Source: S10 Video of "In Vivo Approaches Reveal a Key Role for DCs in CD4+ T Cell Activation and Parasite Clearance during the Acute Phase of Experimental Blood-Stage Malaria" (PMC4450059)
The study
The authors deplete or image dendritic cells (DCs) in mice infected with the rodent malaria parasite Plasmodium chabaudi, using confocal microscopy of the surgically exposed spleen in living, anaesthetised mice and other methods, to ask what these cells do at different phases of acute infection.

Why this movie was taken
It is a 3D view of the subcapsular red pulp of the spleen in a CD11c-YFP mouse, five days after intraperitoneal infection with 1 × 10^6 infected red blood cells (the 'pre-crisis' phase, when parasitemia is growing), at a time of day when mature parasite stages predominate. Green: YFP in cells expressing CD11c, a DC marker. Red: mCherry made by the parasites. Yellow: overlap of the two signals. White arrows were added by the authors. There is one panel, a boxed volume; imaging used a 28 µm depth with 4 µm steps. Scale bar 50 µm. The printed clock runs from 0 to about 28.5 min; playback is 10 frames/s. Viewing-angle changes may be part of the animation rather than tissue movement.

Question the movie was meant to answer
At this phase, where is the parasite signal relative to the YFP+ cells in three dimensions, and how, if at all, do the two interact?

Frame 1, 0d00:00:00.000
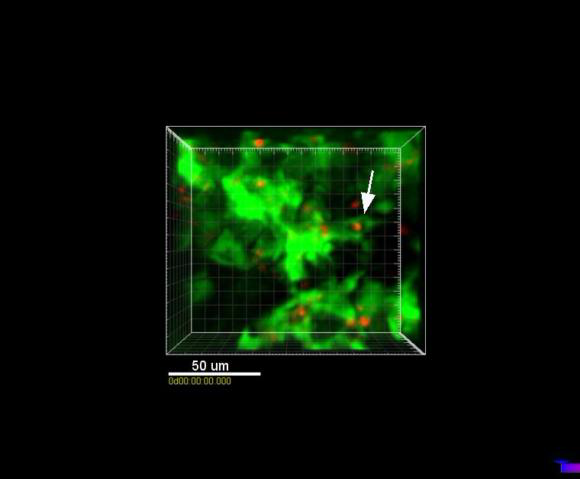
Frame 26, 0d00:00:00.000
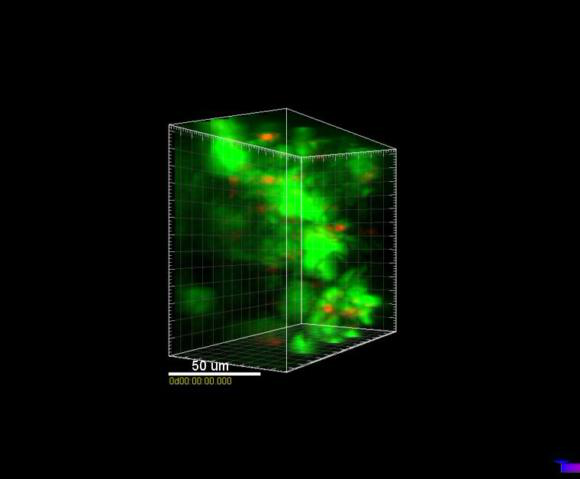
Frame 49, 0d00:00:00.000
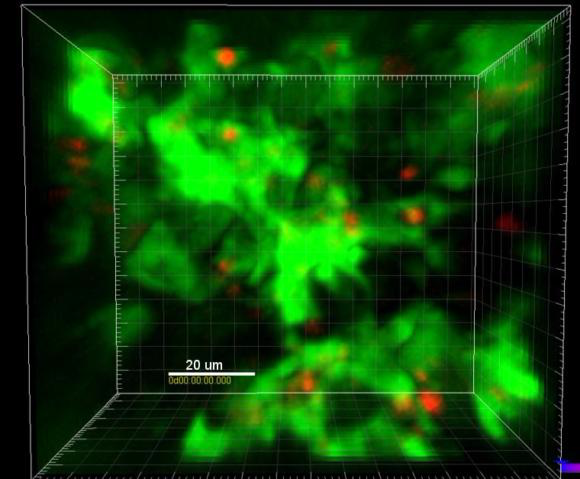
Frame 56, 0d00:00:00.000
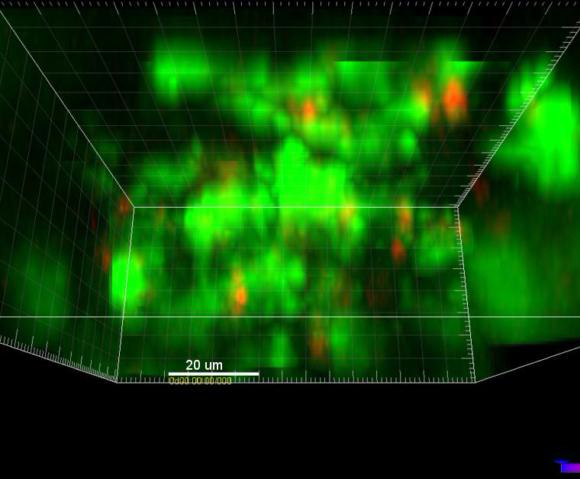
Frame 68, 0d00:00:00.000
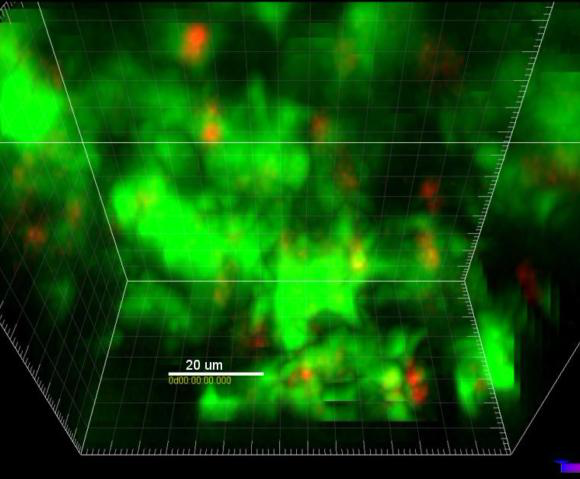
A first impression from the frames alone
Long tethering followed by fast inward capture: a two-step uptake. Seen: the parasite lies on a thin process at 0 min and is still just outside the bright body at 20:26. It is flanked by two processes at 23:36 and surrounded by YFP with a dark border by 28:30. More than 20 min of holding is therefore followed by inward movement within a few minutes. Known: phagocytosis of a bound particle often finishes within minutes. Inference: the delay may be a checkpoint, such as receptor engagement, weakening of red-cell anchorage to the stroma, or a change in the parasite or red cell that finally triggers engulfment. Caveats: the tissue drifts, depth steps are coarse, and the parasite's identity between 0 and 20 min rests on continuity through frames not shown on these sheets.

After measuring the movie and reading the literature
Parasite lingers beside cell, then enters quickly
In one filmed event in a living mouse spleen, a malaria-infected red cell stayed close beside a dendritic cell for about 21 minutes, then moved roughly 6 µm inward in about 3 minutes and became largely surrounded by that cell in the flattened image; whether the cell was holding it during the wait, and what ended the wait, cannot be told from the film.

A dendritic cell in the spleen can meet an infected red cell and not eat it straight away. The question was whether the arrowed parasite in S10 truly waits and then enters quickly, or whether rotation, drift and missing frames create that impression. This is one event (n = 1), and the tests that would show a tether or trigger (raw depth stacks, actin or membrane markers, perturbation, many contacts) cannot be run here.

S10 rushes through the first 20 minutes. S9 Video shows the same cell continuously in fixed view, where the parasite can be followed in every frame. Its distance to the cell body falls slowly from about 18 to 13.5 µm over 21 minutes, then to about 8 µm in three, then levels off. Corrected with two neighbouring particles, its speed is 0.5-0.7 µm/min in the wait, 2.2 in the step and 0.2 afterwards. Green coverage jumps in the same minutes and never rises around a free particle close by. The first reader's sequence is real.

Several measurements qualify it. The simple cell mask never puts the parasite inside; only the hole-filled mask does, at 28-30 minutes. The mask front recedes along with the parasite, coverage drops somewhat at 29-31 minutes, and the parasite dims briefly during the step. A dark-bordered pocket, a process extending beyond the parasite and side views favour internalisation, but closure is not proved.

Nor is the wait clearly a tether. The free neighbour, with no YFP near it, sits at least as still. The cell body spreads about 4.6 µm toward the parasite, and contact looks thinnest at about 10-15 minutes. The red cell may have been lodged in tissue. The checkpoint idea is untested.

Repetition is thin. Of six candidates in S8, one convinces: it waits about 12 minutes and is then covered quickly, but without moving inward. That search missed the known event, so it gives no frequency. In S4 a parasite stays at the membrane without entering.

The authors present this event as phagocytosis in S9 and Fig 5A but, in what I read, do not time it. Cups around red cells are known to take 2-3 minutes and can begin on filopodia, and sinking takes 10-25; delays vary with target; in placenta an infected cell was engulfed in about five minutes.

Verdict: a real single event with a useful time course, and a new instance of familiar delayed phagocytosis.

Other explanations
1) No tether: the red cell is lodged in tissue and the DC grows to it. FOR: free particle C, with no green near it, is equally or more stationary for 30 min; A-C stays 5.6-8.1 µm until 20 min; body front advances about 4.6 µm; contact thins at 9.5-15 min. AGAINST: A creeps at 0.5-0.7 µm/min where C and D move at most about 0.2, and a thin process is near. About 0.5 that this describes most of the wait; it is compatible with the best explanation, which does not claim a tether.
2) Slow 'sinking' uptake through CR3 (10-25 min in vitro). FOR: total time matches. AGAINST: little green coverage for most of the wait; abrupt last step. About 0.15.
3) The parasite slides over or under the cell, or is carried by edge retraction, without internalisation. FOR: red dip suggests a depth change; unfilled mask never encloses it; mask front recedes with it; coverage falls at 29-31 min. AGAINST: dark-bordered pocket, a process still extending beyond the parasite, 7 min of stable position, side views. About 0.2.
4) Drift, focus or camera motion. AGAINST: neighbours lack the step; S9 has no camera motion. About 0.03.
5) Identity swap at the red dip. AGAINST: continuous path; the older yellow spots remain beside the new one at 25 min. About 0.04.

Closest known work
Nearest opened: PMC7948798 (passages): live 3D imaging of peritoneal macrophages eating opsonised human red cells; Fc-receptor cups take 2-3 min and can start on filopodia; CR3 sinking takes 10-25 min or stalls. Same: red-cell target, fast step of the same length, possible start on a thin process. Differs: in vitro, macrophages, known opsonins, uninfected. Left as new: only the measured time course of one event, with an infected red cell and a CD11c-YFP+ cell in living spleen.
PMC3305454 (opened, passages): contact-to-engulfment times for Candida and macrophages, mean 6.7 min wild type, about 22 min for a yeast-locked mutant, some over 30 min, some never. Same: variable delay depending on target. Differs: fungus, in vitro.
PMC3561179 (opened, passages): intravital mouse placenta; a stationary Plasmodium-infected red cell is approached and engulfed by a fetal phagocyte in about 5 min. Closest in vivo analogue; differs in organ, parasite and phagocyte.
PMC8191298 (opened): commentary on PMC7948798.
PMC4669813 (abstract only): Mer mediates both tethering and phagocytosis of apoptotic cells, so tether-then-engulf is an established idea.
PMC4450059 (source, opened): shows this event without timing in what I read.

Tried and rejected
Signed distance to the green edge: stayed positive after the step except with the hole-filled mask at 28-30 min; unreliable because the dark pocket opens the mask, so centroid distance and ring coverage were used, and the contrary result is reported. Ring threshold 40 saturates on dim haze. Automatic S8 search: missed the known event, 5 of 6 candidates rejected by eye, 2 reverse steps, so no frequency claimed. Depth tracking from rotating S10 views not attempted: coarse z and ambiguous spot identity. Particle D lies in dim green, so only C is a clean free-particle control.

